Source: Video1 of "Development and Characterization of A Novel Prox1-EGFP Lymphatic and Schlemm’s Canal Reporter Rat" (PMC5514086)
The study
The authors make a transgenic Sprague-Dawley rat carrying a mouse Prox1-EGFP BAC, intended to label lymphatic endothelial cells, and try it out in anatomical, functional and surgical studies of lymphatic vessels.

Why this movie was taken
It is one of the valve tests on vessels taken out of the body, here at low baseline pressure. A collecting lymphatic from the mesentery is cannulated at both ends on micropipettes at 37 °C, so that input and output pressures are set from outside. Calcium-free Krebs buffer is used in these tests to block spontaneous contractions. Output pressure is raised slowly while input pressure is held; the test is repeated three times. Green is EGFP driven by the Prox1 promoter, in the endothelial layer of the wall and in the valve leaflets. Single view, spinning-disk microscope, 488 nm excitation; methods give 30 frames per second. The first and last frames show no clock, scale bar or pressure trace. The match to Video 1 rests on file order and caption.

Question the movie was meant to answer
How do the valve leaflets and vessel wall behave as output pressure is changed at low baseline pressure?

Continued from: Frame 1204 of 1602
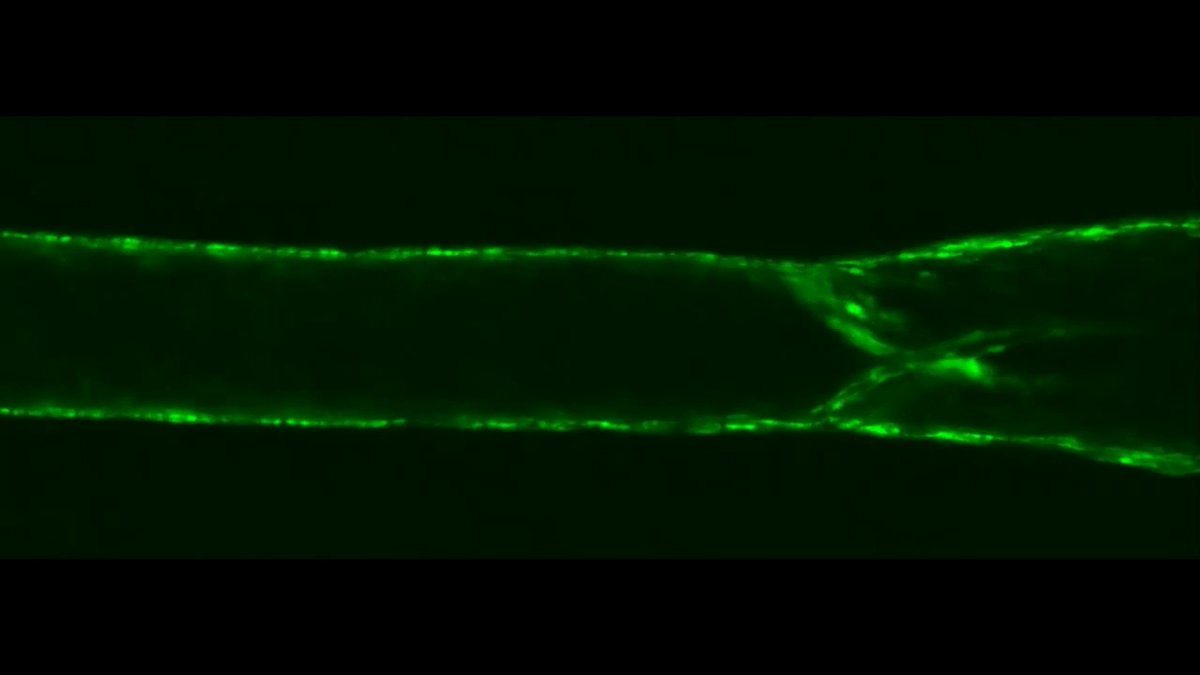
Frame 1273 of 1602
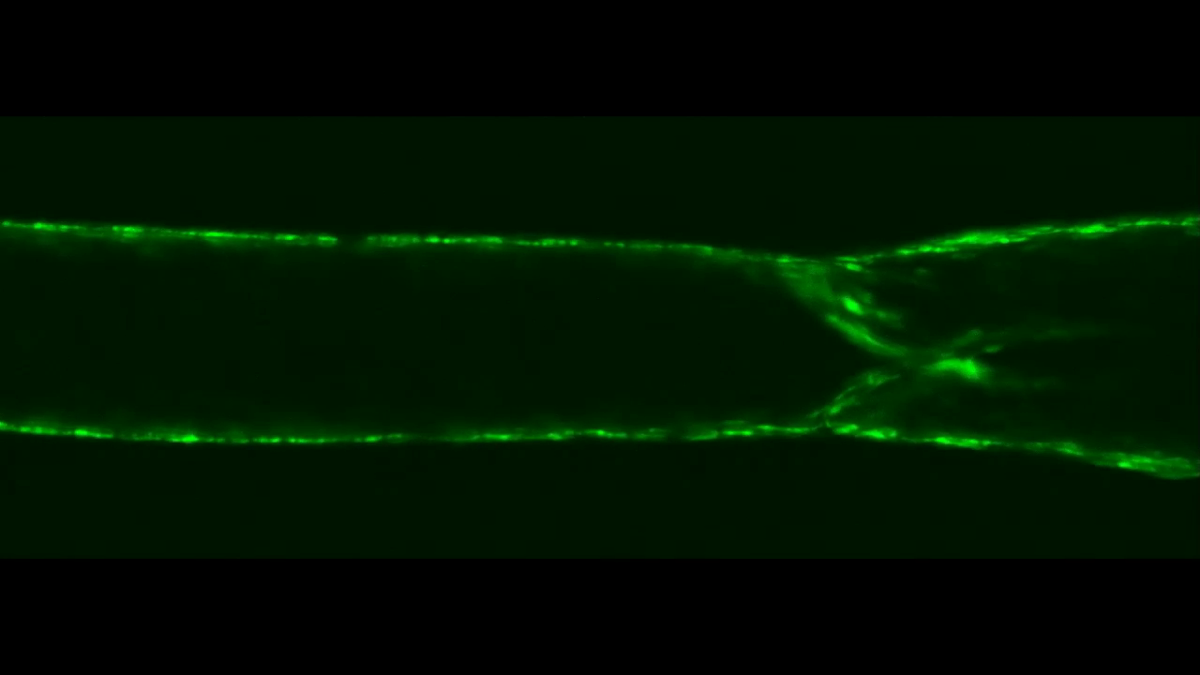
The vessel finishes refilling between beats and comes to rest, with the wall muscle probably relaxed. The tube gains about 10–20% in width, least near the valve, and the sinus, already nearly full, only about 3%. About two-thirds of the tube's gain comes in the first 0.4 s, and the wall is almost flat by about 1.2 s. This slowing fits passive filling: inflow falls as the pressure difference runs down and the stretched wall stiffens. Marks in the EGFP-labelled endothelium move mainly outward and little along the vessel, so this is chiefly circumferential stretch.

The leaflets touch throughout. As filling levels off, the bases draw apart and the contact shortens toward the free edges, but no gap opens between them, and this short contact then holds for more than 1 s. The tube therefore refills from the input side without reaching the pressure needed to part the leaflets, so sinus pressure probably stays slightly above tube pressure. The steady closed state shows no further change that would suggest a rising output ramp.

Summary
A collecting lymphatic beats spontaneously while two Prox1-EGFP leaflets switch between two resting states. Over about 53 s (at 30 frames per second) it contracts twelve times, 3.6–6.1 s apart. Each time the tube narrows to roughly half its width (44–55%) and the sinus by 20–30%, with the sinus first. The leaflets close as narrowing begins, or press together further if already closed.

Until about 18 s, each refill ends with the leaflets open, the gap near a seventh of tube width. Just after the fifth contraction's peak they spring apart briefly and shut near 19 s. They then stay apposed through every rest until about 45 s. At that point, partway through a refill, tube and sinus widen together in an abrupt step and the leaflets reopen. The last two beats have open rests again.

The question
The movie answers it only partly. The closed state fits a small adverse pressure, which is known to be enough: under 0.3 cmH2O closes these valves at small diameter (PMC11343601). It doesn't look like output raised at fixed input, because while the valve rests closed the tube is about 7% and the sinus about 4% narrower; both recover when it reopens. Lower pressure at both ends, more so at the input, fits better, but no trace shows it. I see one closure and one reopening of the resting valve, not three slow ramps.

The paper's other two movies look like the captioned tests. In each, the leaflets of a non-contracting vessel drift together and spring apart three times while tube diameter changes by only 1–2%; one vessel is narrow, the other wide. This file is therefore probably a pumping recording, and closing pressure can't be determined from it.

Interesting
1. The step near 45 s widens both segments within about 0.1 s, faster than refilling just before it, and the leaflets part within 0.5 s. This suggests restored end pressures reopened the valve; a cut in the file is a less likely alternative. The brief opening near 19 s, while the tube was starting to relax, may mark the opposite change. Pressure sensors on each side would test both.

2. Beats slow when the valve rests closed, about 4.6–6.1 s apart against 3.6–4.4 s before (apart from an early 5.5 s) and about 4 s after. They also narrow the tube further, to 44–48% against 47–51% before and 52–55% after. Pressure is known to set lymphatic pacing and contraction strength (PMC12148206), so lower filling pressure is a reasonable guess. My confidence is moderate with twelve beats. Controlled pressure steps with muscle calcium imaging would help.

3. In all eleven beats whose start is visible, half-narrowing runs from sinus to waist to upstream tube, over about 0.15 s, so contraction probably spreads against the flow direction. That direction is known to dominate at equal end pressures (PMC12148206). It would shut the valve before the tube empties, and no clear forward opening appears during narrowing, so much of the tube's fluid probably returns to the input pipette. Flow tracers and calcium imaging along the vessel could test this.

